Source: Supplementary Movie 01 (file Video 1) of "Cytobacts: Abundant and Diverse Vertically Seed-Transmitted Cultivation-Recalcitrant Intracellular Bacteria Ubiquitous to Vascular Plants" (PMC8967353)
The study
The authors survey field plants for bacteria inside shoot cells, using bright-field imaging of fresh, thin, hand-cut tissue sections alongside plating on culture media. They also profile bacterial DNA from shoot tips, seeds and seed-embryos.

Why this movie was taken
It is one of a set of reference movies of known bacteria in pure culture, made before the plant work so that micro-particles in plant tissue could be compared with them. From the file order and the order of names in the text, the strain is most likely Klebsiella pneumoniae, isolated as an endophyte; the file's own caption does not name it. No plant tissue is mentioned for this movie. Imaging is bright-field, with a 100× oil-immersion objective (about 1000×). There is no fluorescent marker; the general method was no stain or a low level of safranin or crystal violet, and which applies here is not stated. Single panel, no scale bar. The printed clock runs from 00:00:00 to 00:00:21, read as 21 s.

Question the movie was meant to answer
What are the size, shape and movement pattern, if any, of these bacterial cells in pure culture?

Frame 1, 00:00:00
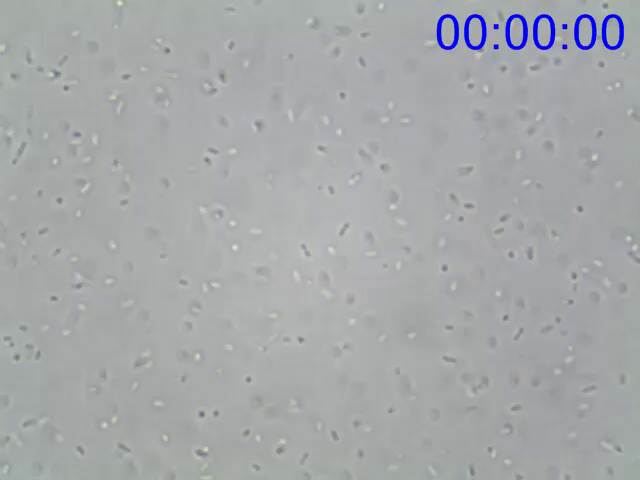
The system is a suspension of single bacteria from a pure culture, most likely the endophyte Klebsiella pneumoniae. Each cell is a short rod whose dense cytoplasm sits inside a Gram-negative envelope, and in Klebsiella often inside a hydrated polysaccharide capsule too faint to expect in bright field. Known Klebsiella strains generally lack flagella, so they cannot swim; cells this small are still jostled and turned by water molecules. The movie will test whether these cells only jitter and tumble or also make directed runs, giving a reference for identifying particles inside plant cells.

At the start, the cells are dispersed through the depth of the liquid, mostly single, with no large aggregates. The same population appears as dark rods, bright rods and faint discs, most simply because refractile cells reverse contrast above and below focus, so brightness does not mark cell types or viability. Many compact round profiles are probably rods viewed end-on, which would mean that cells are free to point in any direction rather than lying flat on the glass. A few longer rods show a mid-cell notch or paired halves, consistent with division before separation. One frame cannot reveal motility, and without a scale bar only proportions can be judged.

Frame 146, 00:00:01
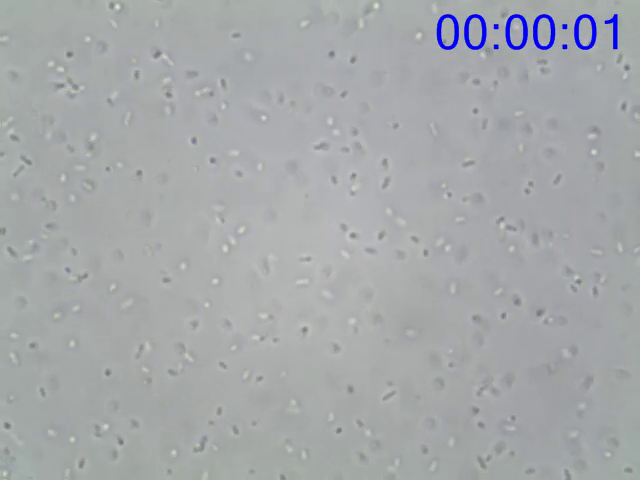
Most free cells are being shuffled in place and rotated by water molecules. Over this interval of about a second and a half they typically end up about a body length from where they began, in no shared direction, so bulk flow is unlikely. One dark rod right of centre wobbles through several angles yet ends close to its start; other profiles alternate between rod and round, supporting the end-on reading.

A few cells do not fit this. Below and left of centre, a bright rod travels about five body lengths in one second on a nearly straight path, turning end over end, while its neighbours stay behind. Random kicks hardly ever add up that way, so it is probably swimming; a dark rod near the right edge does much the same. That is unexpected if the strain is Klebsiella, which lacks flagella (PMC2453333).

A third group keeps its place. One bright rod toward the upper left swings about a fixed spot, while an oblique one just right of centre barely turns. They are probably held at a glass surface, perhaps by envelope polysaccharide or fimbriae. Loose groups on the right form and change shape, more like chance encounters than adhesion.

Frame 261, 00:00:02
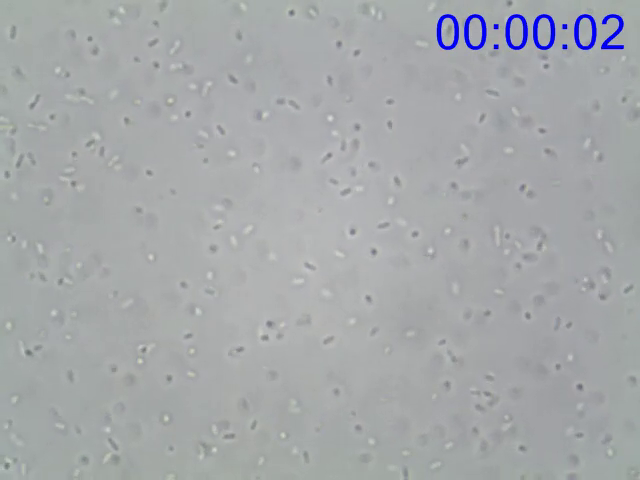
The suspended cells mostly keep tumbling, and they turn more readily than they travel. Just right of centre, a loose foursome of dark rods can be followed through the second half of this interval: each stays within about a body length of its place, while three of them change from rod to compact round profile. This supports the end-on reading and fits thermal motion, since random pushes can reorient a micrometre-scale rod within about a second while moving it only about its own length.

At the far left, a dark cell behaves differently: it covers more than three body lengths in under seven tenths of a second, nearly straight and still turning, so it is probably a swimmer like the two seen in the first interval.

Among the fixed bright cells, the one toward the upper left keeps swinging about its spot, probably because one pole is held to the glass while the rest pivots. The oblique one just right of centre hardly turns, suggesting attachment along more of its length. On the right, a bright profile about twice the usual length is probably an undivided cell or two cells end to end.

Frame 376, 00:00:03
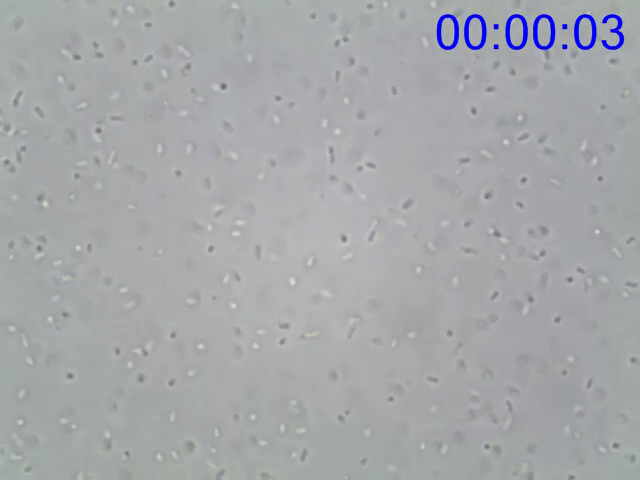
Most free cells are still diffusing and rotating, and their neighbours turn independently. Above and right of centre, two neighbouring dark rods can be followed through the second half of this interval. Each stays within about a body length of its place while one swings from steep to nearly flat and the other shortens into a compact round profile. A shared current would tend to carry both along together, so separate thermal torques on each cell explain this better.

Just below that pair, another dark rod holds its place for the whole second, rocking only slightly as bright cells shift beside it. It could be weakly tethered, or it may simply be a free cell that happened to diffuse little. The loose group farther right keeps changing its spacing and angles, again without locking into a stable aggregate, while several bright cells remain in place, consistent with continued attachment to glass.

Late in the interval, a blurred cell above and left of centre moves steadily for about three body lengths in six tenths of a second, much too far for a random walk in that time, so another cell is probably swimming out of focus.

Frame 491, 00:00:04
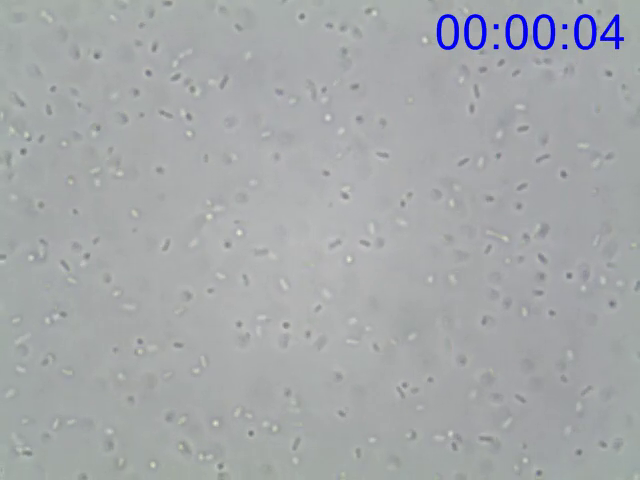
Most free cells keep tumbling while hardly travelling, and two cells near the upper left show this. One begins as a compact dark dot and becomes a steep rod while moving less than half its length. The other, farther left, alternates between rod and dot and ends within about a body length of its start. These are the same cells changing angle in place, so at least some round profiles are rods seen end-on, not cocci or another cell type.

Between them, two neighbouring bright rods part. One holds its place before turning and drifting upward by about a body length, as diffusion predicts. The other leaves sideways and downward, covering three to four body lengths in just over a second in one general direction while flipping end over end. Neighbours do not go with it, so a current cannot explain this, and the distance is far beyond a random walk; it is probably swimming, with a strong wobble of the body. Both cells are bright, so bright contrast gives depth relative to focus and does not mark a cell as attached.

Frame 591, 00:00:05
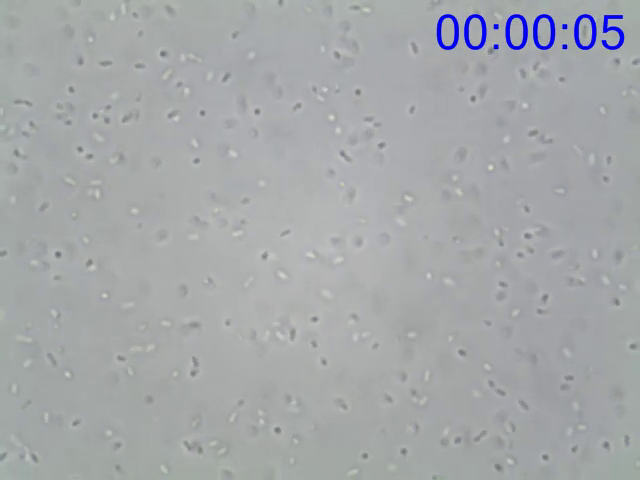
Most free cells are still diffusing and turning rather than swimming. In the loose group on the right, one dark rod can be followed all second: it swings from oblique to steep, shortens to a compact profile, then reappears flatter and blurred as it tilts and probably moves out of focus. Meanwhile it drifts only about a body length sideways. That drift is fairly steady, but its axis keeps changing and it does not speed up along its length, so a slow random walk explains it better than propulsion. I cannot confirm a new directed run here.

Just above it, a long bright profile resolves into two short profiles that stay close but change angle relative to each other. This one was therefore probably two cells, perhaps recently divided and loosely joined or merely touching, rather than one rigid filament.

To the left, two bright cells keep their places; one only tilts. Holding still for one second is only weak evidence of attachment, because some free cells wander this little by chance; the fixed oblique rod just right of centre, still at its place and angle since the start, is the stronger case.

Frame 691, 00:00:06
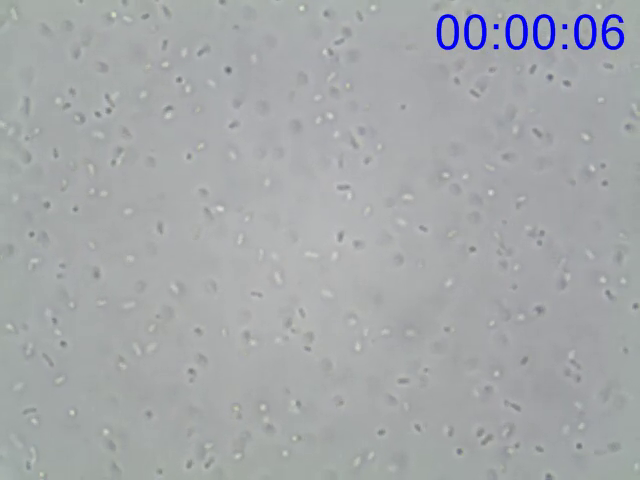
The attached cells offer a second test of motility, because a cell held to glass shows any force it makes as rotation. The oblique rod just right of centre and several other bright cells keep place and angle through the whole second, with no spinning. Directly above that rod, another bright cell swings upright, back through oblique and then flat while hardly leaving its spot. It may be loosely tethered, or it may be a free cell near the glass that happened to diffuse little; its irregular rocking is unlike the steady spin of a cell tethered by a flagellum, as in E. coli.

A clear swimmer crosses the field right of centre in the second half of the interval. A bright rod covers more than three body lengths in six tenths of a second, nearly straight and turning end over end, while its neighbours stay put.

Below the rocking cell, a free dark cell sharpens from a faint dot, probably entering the focal plane, then passes from rod to compact dot and back to rod while staying within about a body length. It tumbles without making a run, as most cells do.

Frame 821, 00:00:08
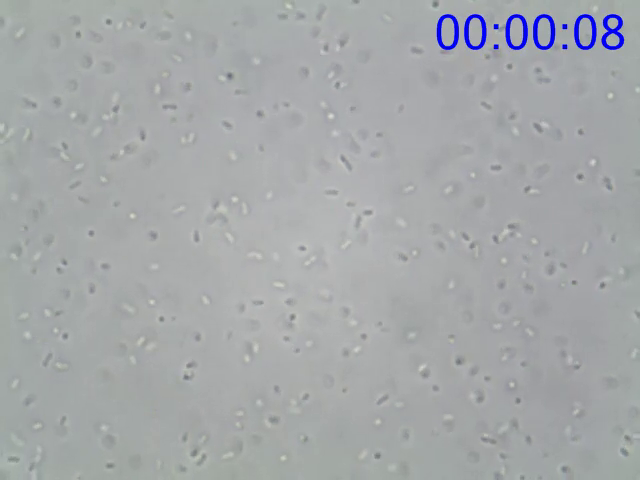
Most free cells still wander without propulsion. Near the centre, a steep dark rod turns end-on and stays a compact dot for most of the interval while drifting sideways and upward by roughly two body lengths, then reappears as a steep rod beside a neighbour that had turned but hardly moved. They end almost touching, probably by chance, so this isn't evidence of adhesion.

Above them, an unusually long dark rod, perhaps approaching division, comes into sharper focus as it slowly swings through vertical. It travels less than its own length, and turns less readily than nearby short rods, as expected because drag against rotation rises steeply with length.

Two cells do more than diffuse. The swimmer right of centre continues early in the interval, and left of centre a bright rod travels about four body lengths in a second while turning end over end.

Among the fixed bright cells, the oblique rod below and right of the pair keeps its angle, while one toward the upper left swings slowly from nearly flat to steep at the same place, consistent with tight and loose attachment.

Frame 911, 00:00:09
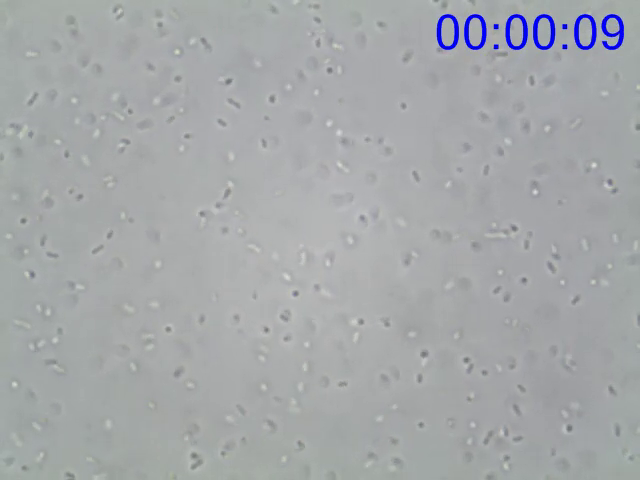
The free cells are also diffusing up and down through the liquid, and two of them now show it directly. Right of and above the centre, a bright rod fades to a small spot, reappears as a sharp dark dot and ends as a dark rod, within about a body length of its start. It appears to be the cell that was rocking above the fixed oblique rod at 06 s, so that cell was free or has come loose from the glass. To its left, the long dark rod noted earlier probably makes the reverse change, becoming partly and then fully bright. Opposite changes side by side, while the fixed oblique rod lower down keeps its contrast, argue against refocusing or shared sinking. They also support the reading that dark and bright are the same cells at different depths.

In the right-hand group, a straight bright profile about twice the usual length turns from oblique to flat without bending. It moves as one rigid unit, probably an undivided cell or a firmly joined pair. A dark cell stays by one end, perhaps loosely attached. I see no directed run in this interval.

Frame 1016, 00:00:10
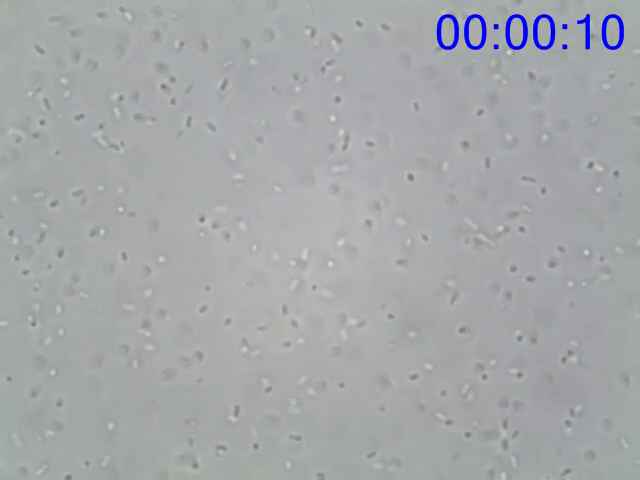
The free cells keep tumbling with almost no net travel. Right of centre, one dark rod shortens to a compact dot, lengthens to a steep rod and becomes a dot again, all within about a body length. Returning to the same two profiles at one spot fits thermal tilting in and out of the focal plane, not growth or a change of cell type.

In the right-hand group, the double-length bright unit stays nearly flat for much of the interval, then swings oblique near the end, still straight and shifting less than its own length. The dark cell beside one end is apparently left behind with a gap, which weakens my suggestion that it was attached; they were probably just close neighbours.

Above centre, a long bright rod rocks between oblique and flat with little travel. It is probably the long rod that reversed contrast a second ago, so it is free and slow rather than pinned to the glass. The oblique rod to its lower right keeps both position and angle, and one toward the upper left turns from steep to nearly flat at its fixed place, consistent with firm and loose attachment. I cannot confirm a directed run here.

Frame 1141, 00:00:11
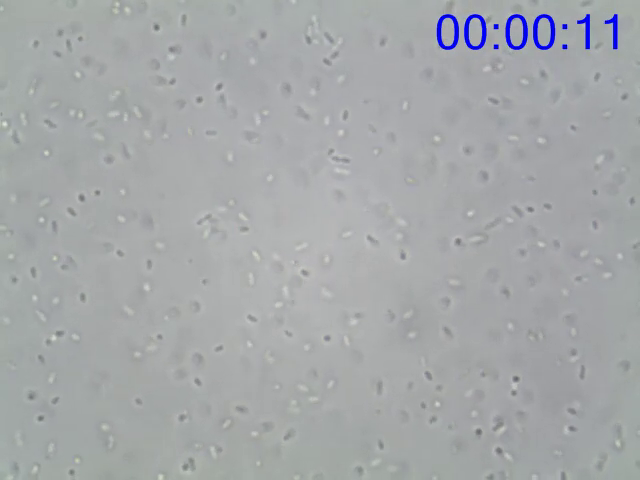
The longest cells turn slowly and without a preferred sense of rotation, as expected for passive rods. In the right-hand group, the straight, double-length bright unit swings from oblique through flat to a slight opposite tilt, shifting less than its own length. This reverses the swing seen at the end of the last interval, so thermal torque explains it better than a sustained spin. A dark cell sharpens beside its left end and stays close while changing from dot to short rod and back. Again, that could be chance proximity.

Above the group, a dark rod with a faint mid-length notch slowly rotates in place, then fades as it tilts or leaves focus. Just above centre, a longer dark profile with two visible segments swings from oblique to nearly flat beside a bright cell that holds its position. The segments turn together, consistent with daughters still joined after division.

Two bright rods of ordinary length contrast with this. One near the upper left and one above and left of centre each cover about four body lengths in just over a second, turning rapidly end over end as they go, so both are probably swimming.

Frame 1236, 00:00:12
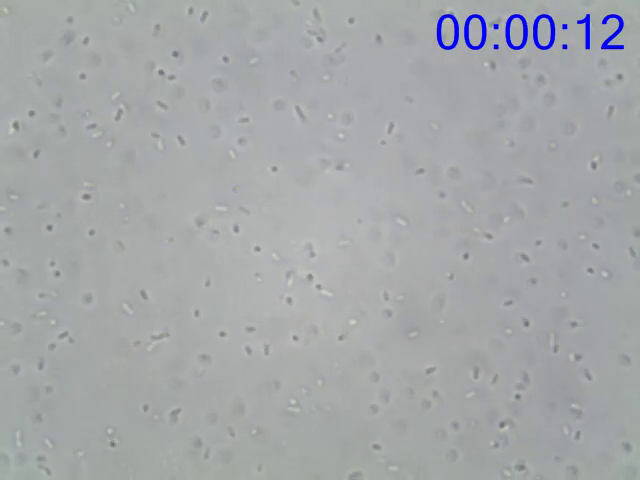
The loose right-hand group disperses, confirming that most of its cells were neighbours by chance. The short row of dark rods at its upper edge breaks up within the second, by small unlinked steps rather than runs.

What remains near the double-length unit's place is an aligned pair of segments, one bright and one dark. The unit has probably tilted so that its halves lie on opposite sides of focus, although an overlapping second cell could look similar.

Higher up, a dark rod flattens, sharpens, then blurs into a faint disc while shifting less than its own length. Below and left of it, a thin, faint rod becomes distinct and turns in place. Both fit tilting and vertical diffusion. Elsewhere, above and left of centre, a bright rod travels about three body lengths in nine tenths of a second while turning end over end, so a rare swimmer is again present.

Bright profiles become scarcer across the field while several fixed cells stay put, some fainter; a small focus change may therefore contribute, and this fading need not mean detachment or death.

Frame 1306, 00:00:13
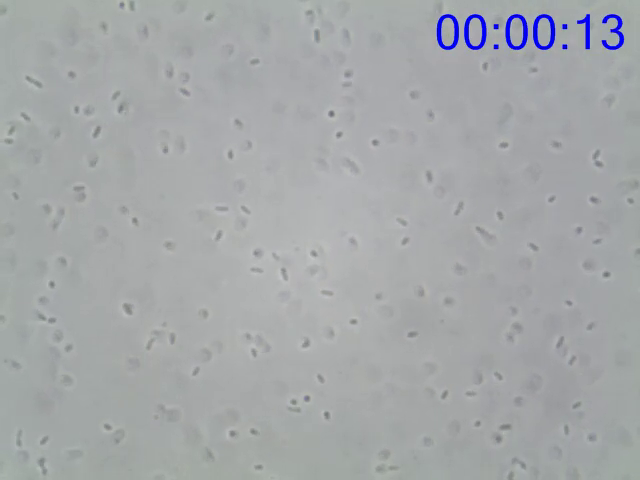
The attached cells stay in place while the focal plane moves toward their layer, which settles what bright contrast means here. Across the field, stationary bright rods fade and return dark at the same spots within this interval. Left of centre, a flat rod does so without changing place or angle. Farther left, another follows the same course as the dark cell just below it blurs to a disc. Such a synchronous reversal cannot be each cell diffusing separately, and it confirms the refocusing I only suspected last time: bright cells were intact rods on the far side of focus, the stationary ones held at a common depth, probably on the glass, and they were neither dying nor detaching.

Refocusing cannot explain turning, so the free cells are still tumbling. Near the upper left, a dark rod about twice the usual length sharpens and swings from steep toward flatter, shifting less than its own length. It is probably an undivided cell or joined daughters. The changing focus interrupts most tracks, so I cannot confirm or exclude a run here.

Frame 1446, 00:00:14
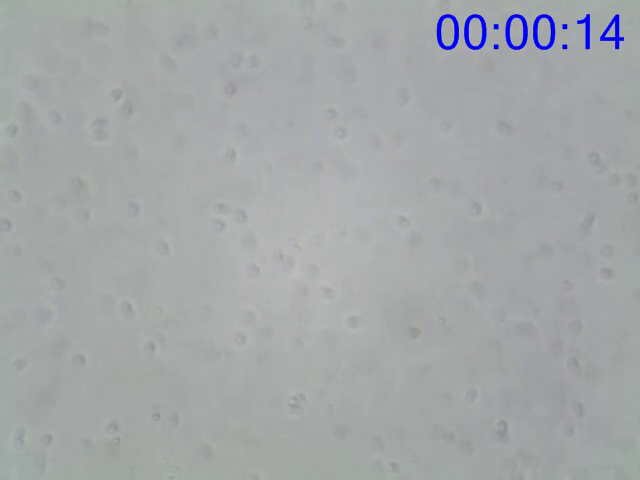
The attached cells hold their places while the focal plane passes beyond their layer, so the widening to pale discs is defocus, not swelling or lysis. The flat rod left of centre and several others, including two compact profiles above centre, keep their positions as free neighbours shift. Tiny specks become distinct early in the interval as the cells begin to blur. At least one, right of centre, stays fixed; anything that small would jitter more than a cell if free, so it is probably stuck to the glass. This strengthens the idea that the attached layer lies at a surface. Their identity is unknown, but they are far smaller than the cells.

Near the upper left, the rod that has pivoted at one place since the start turns from steep to flat, and another cell drifts in above it. The pivoting rod stays in the attached layer, so it is loosely held, probably by one end. Together the two resemble a dividing pair, yet they had been apart moments before, so this is a chance encounter. Strong blur now prevents judging true cell size or excluding brief runs.

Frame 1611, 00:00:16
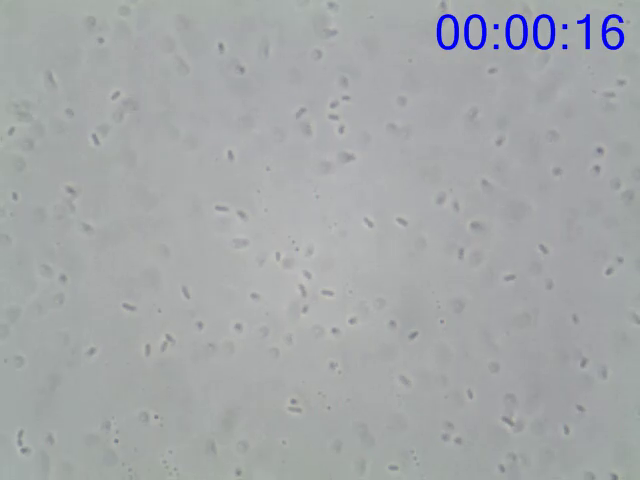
The attached cells are intact and still stuck: as the focal plane returns to their layer, pale discs sharpen into dark rods at the same places, including the flat rod left of centre and an oblique one just right of centre. This supports defocus rather than swelling or lysis. In sharp focus, the rods are roughly two to three times as long as wide.

The tiny specks sharpen at the same depth. Several keep their positions, and a cluster near the centre keeps its spacing, so they are probably residue on the glass, not small free cells.

Refocusing cannot hide the tumbling of free cells. Beside the fixed oblique rod, a cell appears as a disc, shrinks to a dot and opens into a rod almost in place. Farther right, a rod swings from one slant to the opposite, turns nearly end-on, then reappears as a blurred rod, travelling only one to two body lengths. I see no directed run.

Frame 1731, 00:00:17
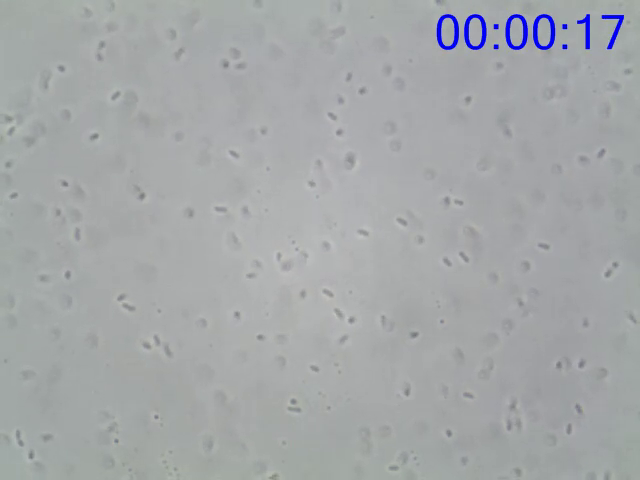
The attached cells now provide a steady reference against which the free cells clearly tumble. The flat rod left of centre, the oblique rod just right of centre and the specks keep their places and sharpness, so focus is nearly constant and their neighbours' changes come from real tilting or vertical diffusion. Beside the fixed oblique rod, a free cell goes from oblique to compact, flat, steep and flat again, yet ends only about a body length away. Just below centre, another rod stays put but rocks between flat and oblique, consistent with loose attachment.

Farther right, a steep rod turns oblique as a second cell sharpens beside it from a dot into a nearly parallel rod. They resemble newly separated daughters, but the second cell probably arrived from out of focus; no division is seen. Above centre, the loose string of dark cells keeps roughly its order while its members turn independently, so they are not rigidly joined.

A dark cell passes just left of and below that string, covering about four body lengths in nine tenths of a second on a nearly straight path while the fixed cells beside it do not move. It is probably swimming, and a smaller-looking dark cell nearby makes a similar run.

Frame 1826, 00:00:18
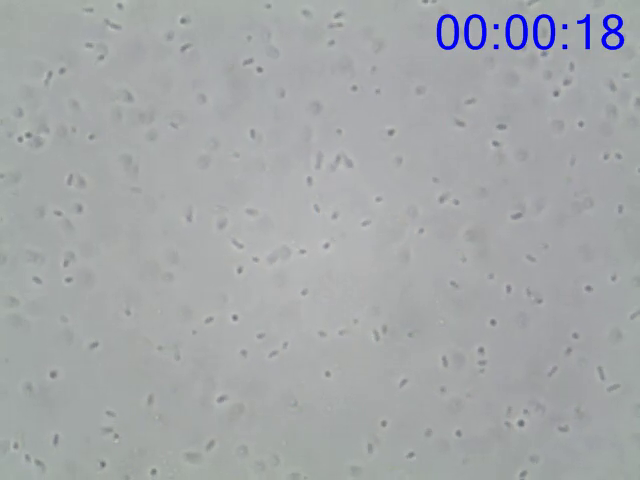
The focal plane leaves the glass and moves into the liquid late in this interval, so the view shifts from attached to free cells. The fixed oblique rod just right of centre, a flat one below centre and the nearby specks hold their places, then fade together as many suspended cells sharpen. The fading does not mean detachment, nor the extra sharp cells growth; both fit an attached layer beneath free cells.

Before fading, two members of the loose string above centre keep their positions while the upper one rocks from one slant to the other, so these two are probably loosely attached, not drifting free. Farther right, the nearly parallel pair separates: one rod pivots in place while the other drifts away by over a body length, weakening the idea of joined daughters.

Beside the fading oblique rod, a free cell turns through flat, oblique and steep within about a body length. Above and right of centre, another dark rod instead travels about three body lengths in eight tenths of a second, flipping its axis as it goes, which is too far for diffusion and probably swimming.

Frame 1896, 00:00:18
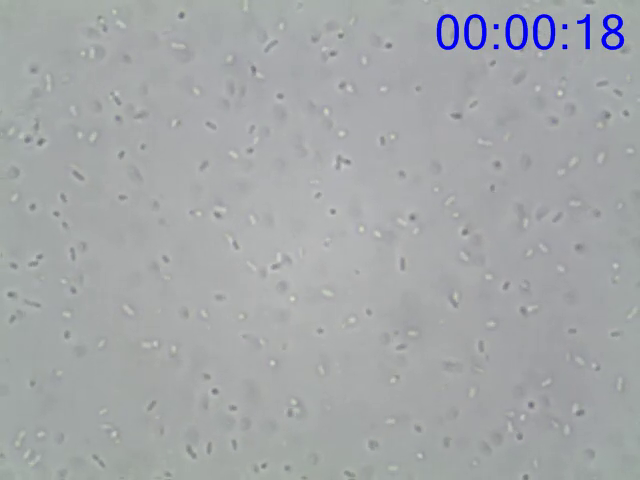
The attached layer returns to view as the focal plane settles farther into the liquid: rods that had faded away reappear mid-interval as bright profiles, much as at the start, while the suspended cells in focus stay dark. Many bright rods then hold their places, including an oblique one near the centre and a steep one toward the upper left, so they are probably the same glass-bound cells seen from another depth, not new arrivals. At far left, one bright rod swings from flat to steep in place, consistent with loose attachment.

Among the free cells to its lower left, a steep dark rod turns end-on, then opens obliquely against a blurred neighbour. The two briefly resemble one long cell before a single oblique rod remains, so overlap can imitate an undivided cell. Above centre, dark rods hold a V-shaped arrangement, perhaps joined at one pole, though chance contact remains possible. I see no directed run.

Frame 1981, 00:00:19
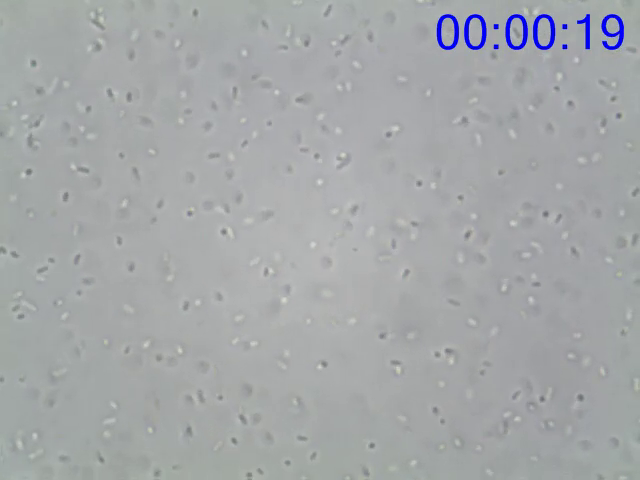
Most free cells go on tumbling without travelling, while focus stays nearly constant, so their changes in outline reflect real turning or vertical diffusion. Right of centre, two neighbouring dark rods stay within about half a body length of their starting places. One sharpens and shortens to a compact dot, while the other swings through flat and back to oblique. Because they turn independently, a rigid joint is unlikely. To their left, another cell stays compact most of the interval, then opens into an oblique rod almost in place.

Above the pair, a bright rod swings progressively from nearly flat to steep without leaving its spot. No cell was held there when the glass was in focus, so it is probably a free cell that has diffused little. A truly attached rod toward the upper left, present since the start, turns from steep through flat to the opposite slant in place.

Near the upper edge of the field, a bright rod travels about four body lengths in eight tenths of a second, so a rare swimmer is again present.

The V-shaped arrangement above centre loses its shape, leaving an oblique dark rod beside a bright profile. This weakens a rigid connection but leaves a flexible one or chance contact possible.

